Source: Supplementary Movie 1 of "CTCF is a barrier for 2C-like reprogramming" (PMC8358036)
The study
The authors work with mouse embryonic stem cells (ESC) in culture and study the rare 2-cell-like (2C-like) state, which resembles the 2-cell embryo, and what controls entry into it. One tool is an ESC line (ESC Dux) in which doxycycline (DOX) switches on DUX, a transcription factor normally expressed in the 2-cell embryo.

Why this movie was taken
To follow individual DOX-treated ESC Dux cells live. All imaged cells come from one treated culture; there is a single panel. Green is H2B-GFP, which labels chromatin and so shows nuclei. Red is LTR-RFP, a reporter driven by a MERVL retroviral promoter and used to mark 2C-like cells. Confocal imaging, 20x objective; 192 frames, about 15 min apart. The printed clock (h:min:s) runs from 0:00:00 to 47:38:21. Scale bar 50 µm. The DOX dose, and whether clock zero is the moment of DOX addition, are not stated for this movie.

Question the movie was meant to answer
Over about two days with DOX, does the red reporter change, in which cells and when, and how do cells with and without it behave?

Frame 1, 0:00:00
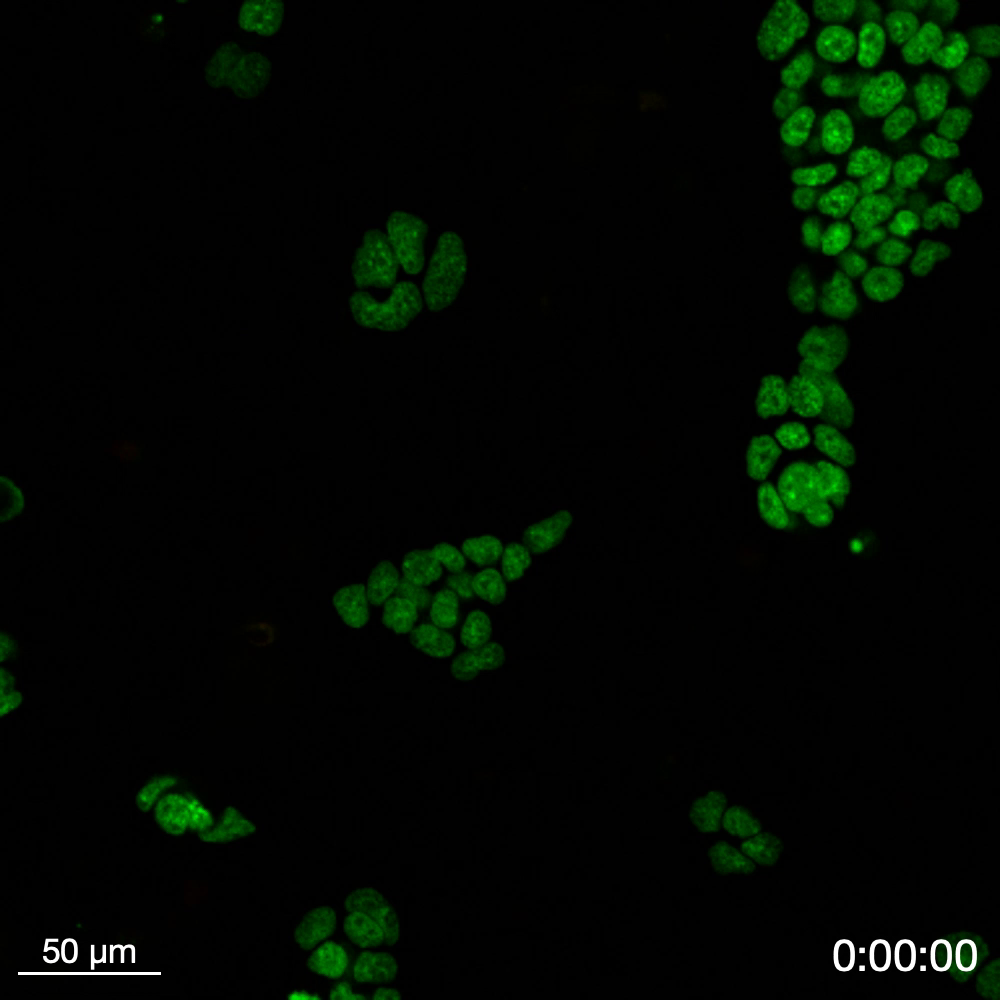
Mouse ESC are pluripotent cells that divide quickly and grow as tight colonies, held together largely by E-cadherin. They normally keep MERVL, an endogenous retrovirus active in the 2-cell embryo, silent. In other work only around 1% or fewer of cultured ESC switch it on at any moment, and they do so transiently. DUX can force that switch: it binds MERVL LTRs and promoters of 2-cell genes such as Zscan4 and recruits the acetyltransferases p300/CBP, opening the chromatin. Here DOX supplies DUX, LTR-RFP reports whether the MERVL promoter responds, and H2B-GFP lets each nucleus be followed through division or death.

At clock zero the population is in the ordinary ESC state by this reporter: no nucleus is accompanied by LTR-RFP above background, in the large crowded colony or the small islands. That fits a culture in which DUX has not yet acted, though RFP needs time to be made and mature, so early promoter activity could be missed. H2B-GFP shows mostly smooth, oval interphase nuclei with bright foci, probably chromocentres of clustered pericentromeric heterochromatin. Nuclei vary, however: one four-nucleus island has unusually large ones, one of them horseshoe-shaped, and a small condensed body beside the large colony is probably a dead cell's remnant.

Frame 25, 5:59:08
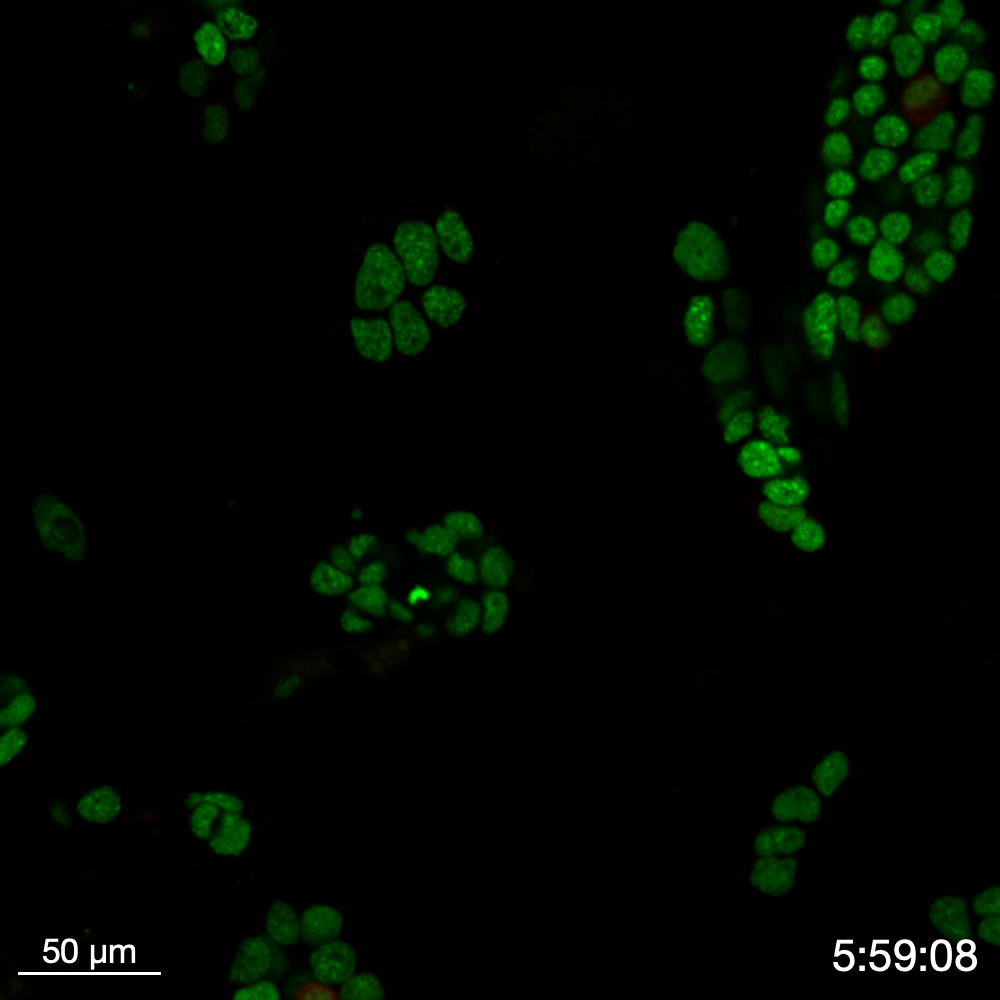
The first cells are now switching on the MERVL promoter. LTR-RFP is detectable in a bottom-island cell from about 4:30 and in a cell inside the large colony from about 5:15; by 6 h both are clear, and fainter signal surrounds a nucleus at the large colony's lower margin and the cell at the tip of its lower arm, while immediate neighbours stay negative. If DOX was added near clock zero, the delay of hours fits the steps needed: DUX must be made, open the LTR chromatin, and RFP must then mature. Uneven DUX levels or chromatin readiness probably explain the scatter, though so few cells could still include spontaneous 2C-like ones.

The reporter-negative population keeps cycling: condensed mitotic chromosomes appear repeatedly in the large colony. In the four-nucleus island, the horseshoe nucleus divides by about 1 h and the long one at about 5 h, making six. Those large nuclei were therefore probably in G2, not abnormal. The large colony's lower arm also loosens as cells move apart. A compact bright body in the central island could be mitotic or dying.

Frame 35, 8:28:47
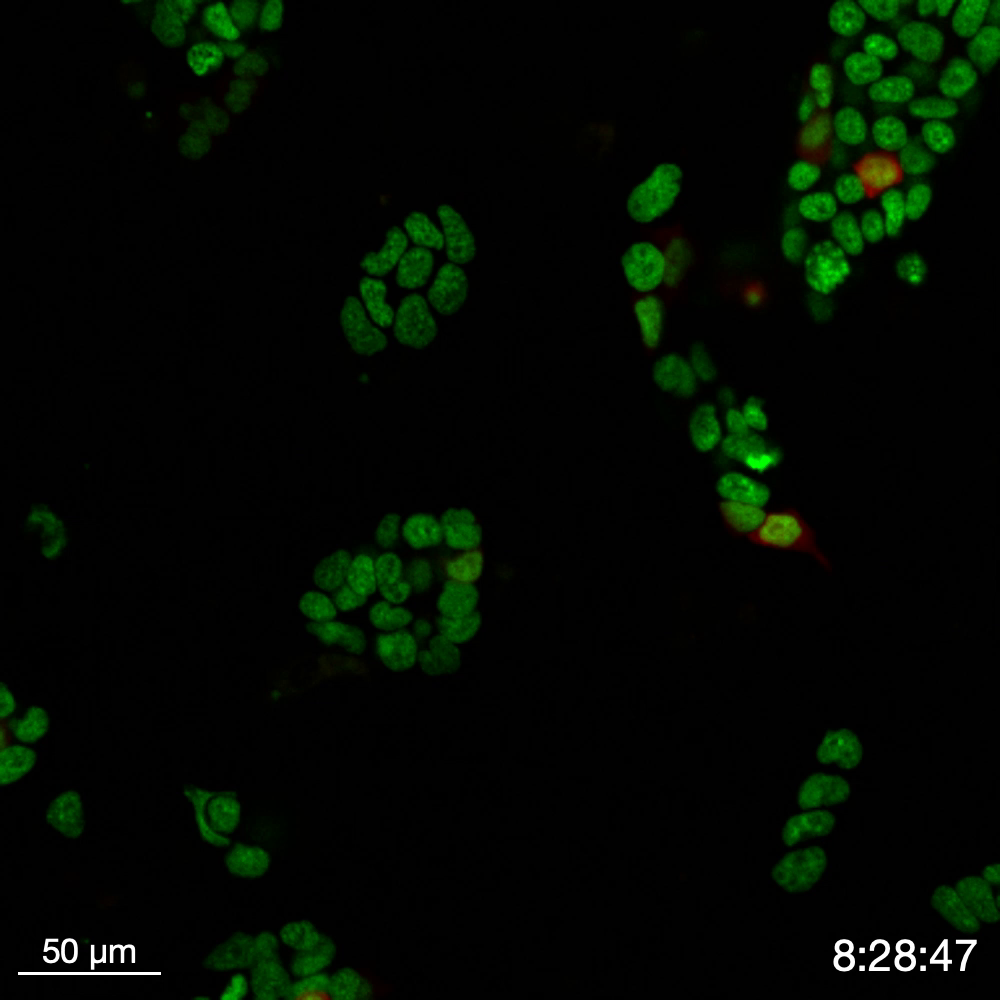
DUX-dependent activation of MERVL is spreading through the culture cell by cell, not colony by colony. LTR-RFP builds up steadily over about two and a half hours in the cell at the tip of the lower arm, which also extends a pointed process, and weaker signal appears in its neighbour, in cells higher in the arm, at the large colony's edge and in the central island. Such scattered onsets point to cell-to-cell differences in DUX dose or chromatin state.

MERVL activity does not stop a cell from entering mitosis: the large colony's first positive cell rounds up, condenses its chromosomes by about 6:45 and has compact mitotic chromatin at 7:00, then fades from the plane with its outcome unseen. Another positive cell becomes that colony's brightest too abruptly for new RFP synthesis and probably moved into the focal plane.

Reporter-negative cells still divide: the former four-nucleus island completes two more mitoses, going from six nuclei to eight. The central island's compact body is gone within 30 min, favouring mitosis over death. The arm has now separated from the colony, leaving a small rounded RFP-positive body in the gap, perhaps a dying or partly out-of-plane 2C-like cell. At the colony's lower outer side, a detached nucleus with clumped chromatin may also be dying.

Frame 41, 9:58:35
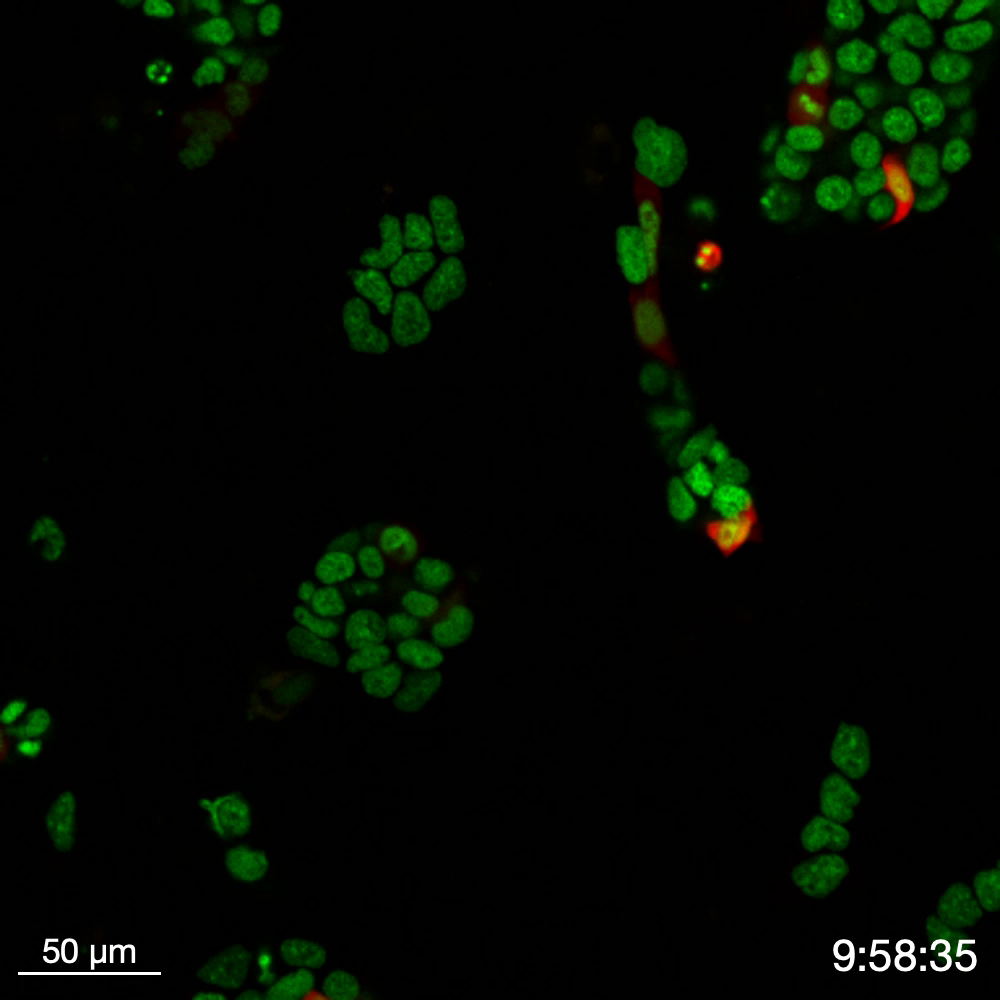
DUX-driven MERVL activation is deepening in cells that had already begun and reaching a few more, including the lower cells of the upper-left island. In the detached arm, the two weakly positive cells gain LTR-RFP and stretch into spindles, while the tip cell brightens and draws in its process. The large colony's brightest cell also narrows into a crescent. Such shape changes probably reflect altered adhesion or squeezing by neighbours, not necessarily the 2C-like programme.

A second positive cell now enters mitosis: at the large colony's edge, it condenses its chromatin by about 9 h. It shows no separated daughters an hour later, suggesting slow or stalled mitosis, though early death is possible. Reporter-negative cells still divide in several islands, while the eight-nucleus island stays undivided and negative.

The rounded RFP-positive body now contains compact chromatin balls, strengthening the case for apoptosis; its fading and return were probably focal drift. The detached, reporter-negative nucleus with clumped chromatin breaks into bright balls by about 9:00-9:15 and drifts off, and one in the upper-left island looks similarly fragmented, so death is not confined to positive cells.

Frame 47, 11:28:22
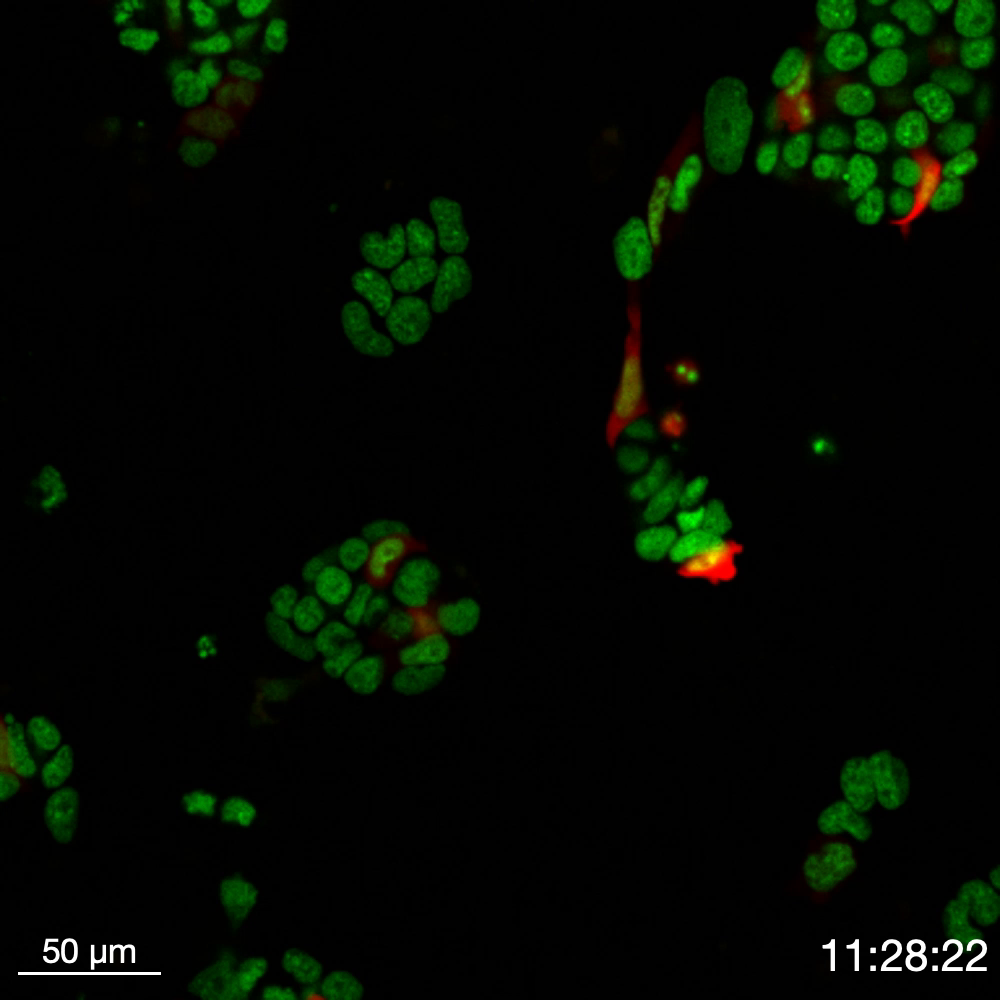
DUX-driven MERVL activation keeps strengthening in scattered cells: LTR-RFP rises in two cells of the central island and first rims the lowest cell of the four-cell chain, while the eight-nucleus island stays negative. Around these cells, cycling continues. Sister chromatids separate in the central island around 11:00-11:15, and one cell of the isolated pair divides into two compact daughters. The condensed RFP-positive cell at the large colony's edge still shows no clear daughters.

The arm is under remodelling: its lower RFP-positive cell thins into a long spindle as the upper cells pull away toward the large colony. Migration and tension on remaining contacts probably stretch it; nearby negative nuclei elongate too.

Two rounded RFP-positive bodies are now distinct, one holding two compact chromatin balls, consistent with apoptotic fragments drifting beside the arm. The fragmented reporter-negative nucleus floats farther off as condensed chromatin, as a dead, unattached cell would. A different nucleus, smooth and intact, settles against the arm's upper cells and elongates.

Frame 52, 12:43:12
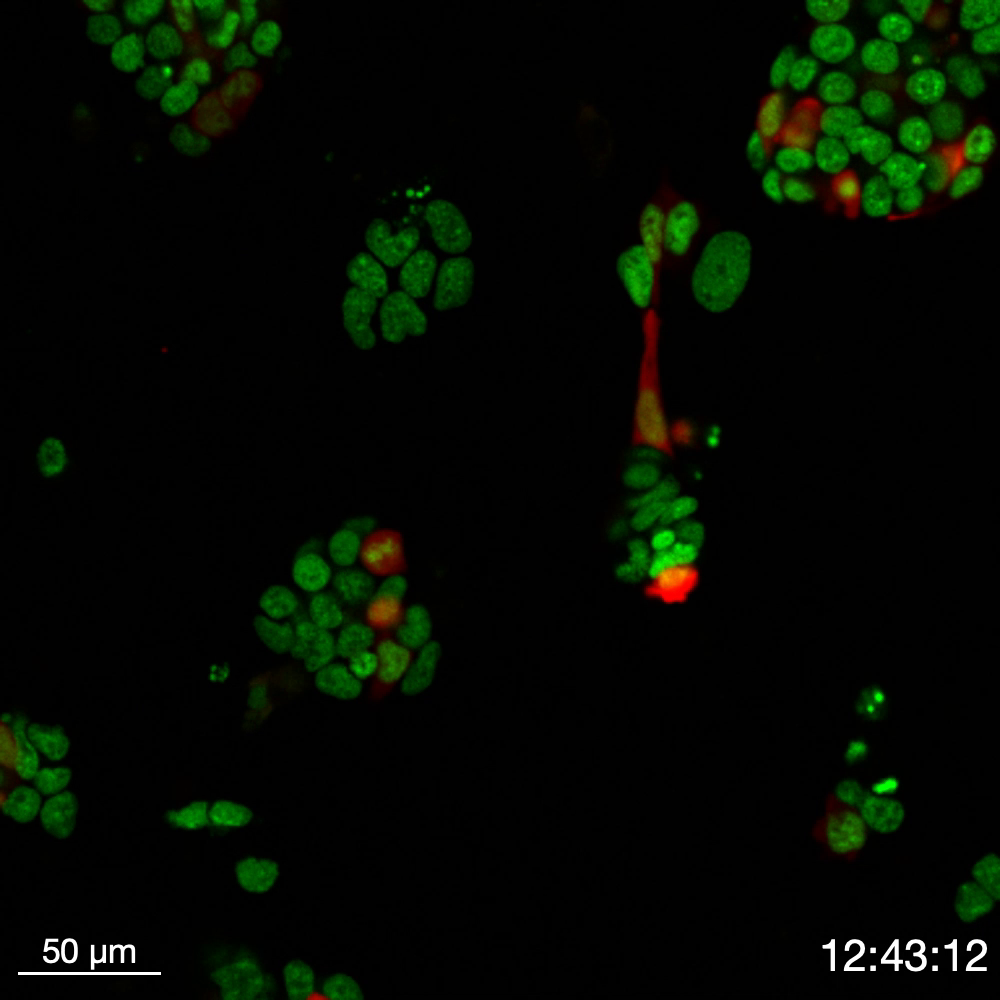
Death and division now run alongside the DUX response. A reporter-negative cell in the eight-nucleus island distorts its nucleus at about 12:00 and shatters it by 12:13, leaving seven nuclei and scattered chromatin. That speed fits apoptosis, in a cell with no detectable LTR-RFP, born in the division at about 7 h; DUX below the reporter threshold could still contribute.

In the central island, the upper LTR-RFP-positive cell rounds up and its chromatin becomes compact and irregular, suggesting mitosis in a cell with an active MERVL promoter, although no daughters have separated. A neighbour lower down gathers its chromatin into a ring from about 12:15, as in a prometaphase seen end-on. The isolated pair's daughters re-form smooth nuclei. In the four-cell chain, one nucleus clumps by 12:28 and a compact bar and a second bright mass lie there at 12:43, probably separating chromatids, though nearby debris leaves death possible.

LTR-RFP rises at the large colony's lower margin and in the chain's lowest cell. Beside the arm, the dying body loses RFP while its chromatin balls persist, perhaps as its membrane leaks. The large-nucleus cell moves from the colony to the arm's upper cells.

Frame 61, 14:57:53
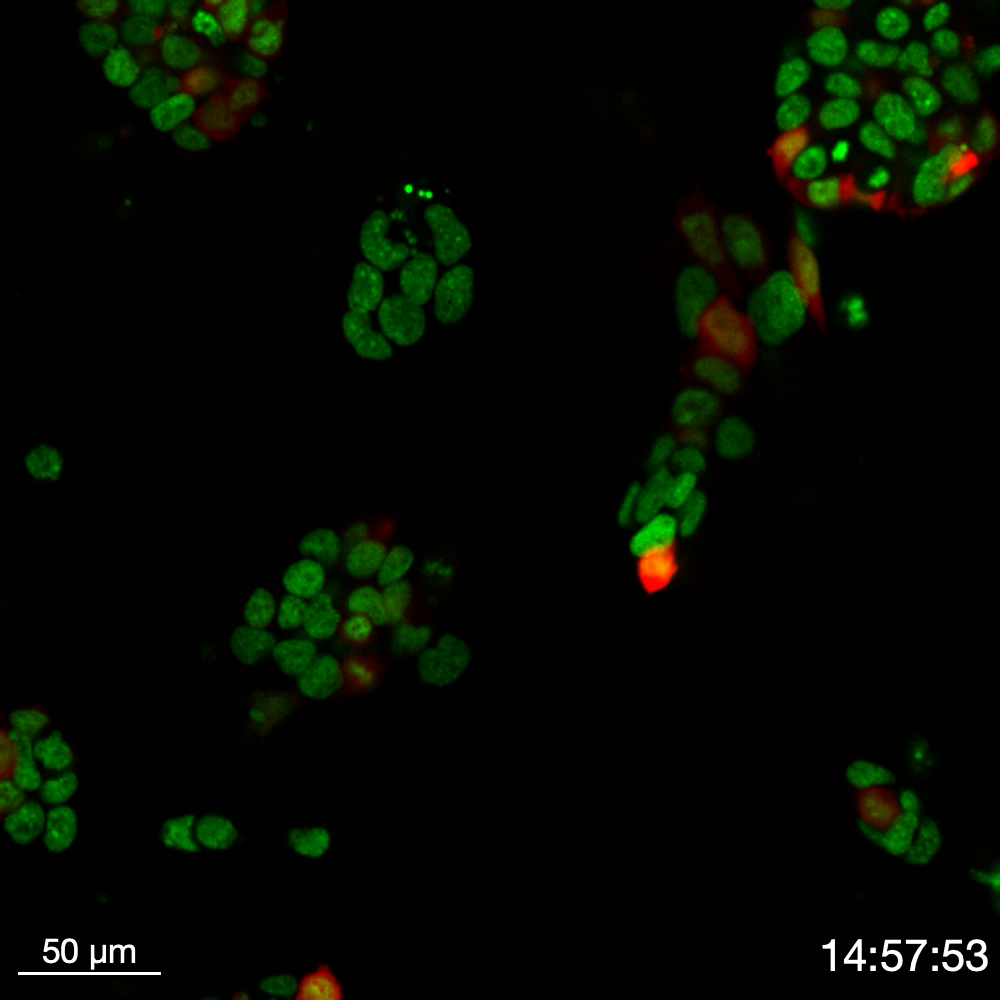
Mechanical remodelling dominates this interval. The arm's LTR-RFP-positive spindle cell shortens steadily from about 13:30 into a compact polygon, drawing nearer the upper cells, as expected if its own contraction and release of tension end the stretch. Another positive cell leaves the large colony's margin, elongates and reaches the large-nucleus cell by 14:58, so the MERVL-active state is compatible with migration. An upper, weakly positive cell's nucleus is drawn into a hook with a thin strand at about 13:30-14:30, and an intact oval nucleus then lies there, favouring temporary squeezing over apoptosis.

In the central island mitosis is slow, with or without LTR-RFP. A positive cell holds plate-like chromatin from about 14:00 without separated daughters an hour later; the cell with ring-like chromatin, now weakly positive, has kept it for nearly three hours; and a reporter-negative cell at the island's edge holds a plate from about 13:15 throughout. Two compact chromatin masses in the large colony are probably new daughters. The chain's nuclei increase, supporting mitosis there.

LTR-RFP also rises in the upper-left island; the seven-nucleus island remains negative. Clumped chromatin beside the migrating cell could be dying or mitotic.

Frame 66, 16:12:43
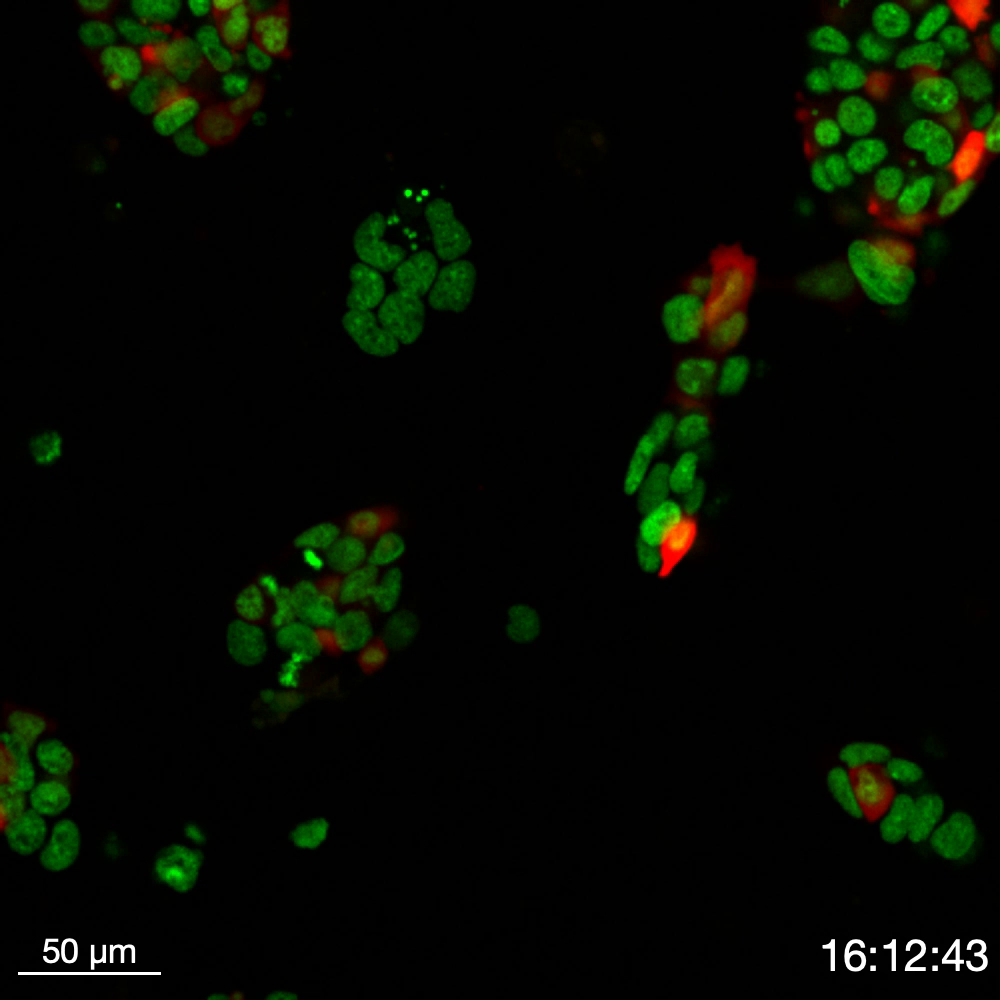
The arm's upper group is splitting, probably because contractile cells are swapping one set of contacts for another. From about 15:12 the large-nucleus cell and its LTR-RFP-positive companion move together to the large colony, a weakly positive cell trailing across the gap. The big nucleus narrows and looks wrinkled by 15:57, as expected if it is being compressed. The remaining bright positive cell spreads upward over a weaker neighbour, so MERVL-active cells both leave and stay.

At the large colony's outer margin, another positive cell dwindles between about 15:27 and 15:57 to a rounded RFP body, then scattered specks; apoptosis is likely, though it may be partly out of plane.

In the central island, the positive cell keeps its plate until about 15:43, then elongates by 15:57 with only faint chromatin in the plane, so it probably enters anaphase out of focus after nearly two hours. The ring-like positive cell and the reporter-negative plate instead each give way to one smooth nucleus, suggesting exit from mitosis without division. Other reporter-negative chromatin condenses nearby. In the former four-cell chain, the positive cell gains LTR-RFP and a negative cell apparently migrates in. The seven-nucleus island stays negative.

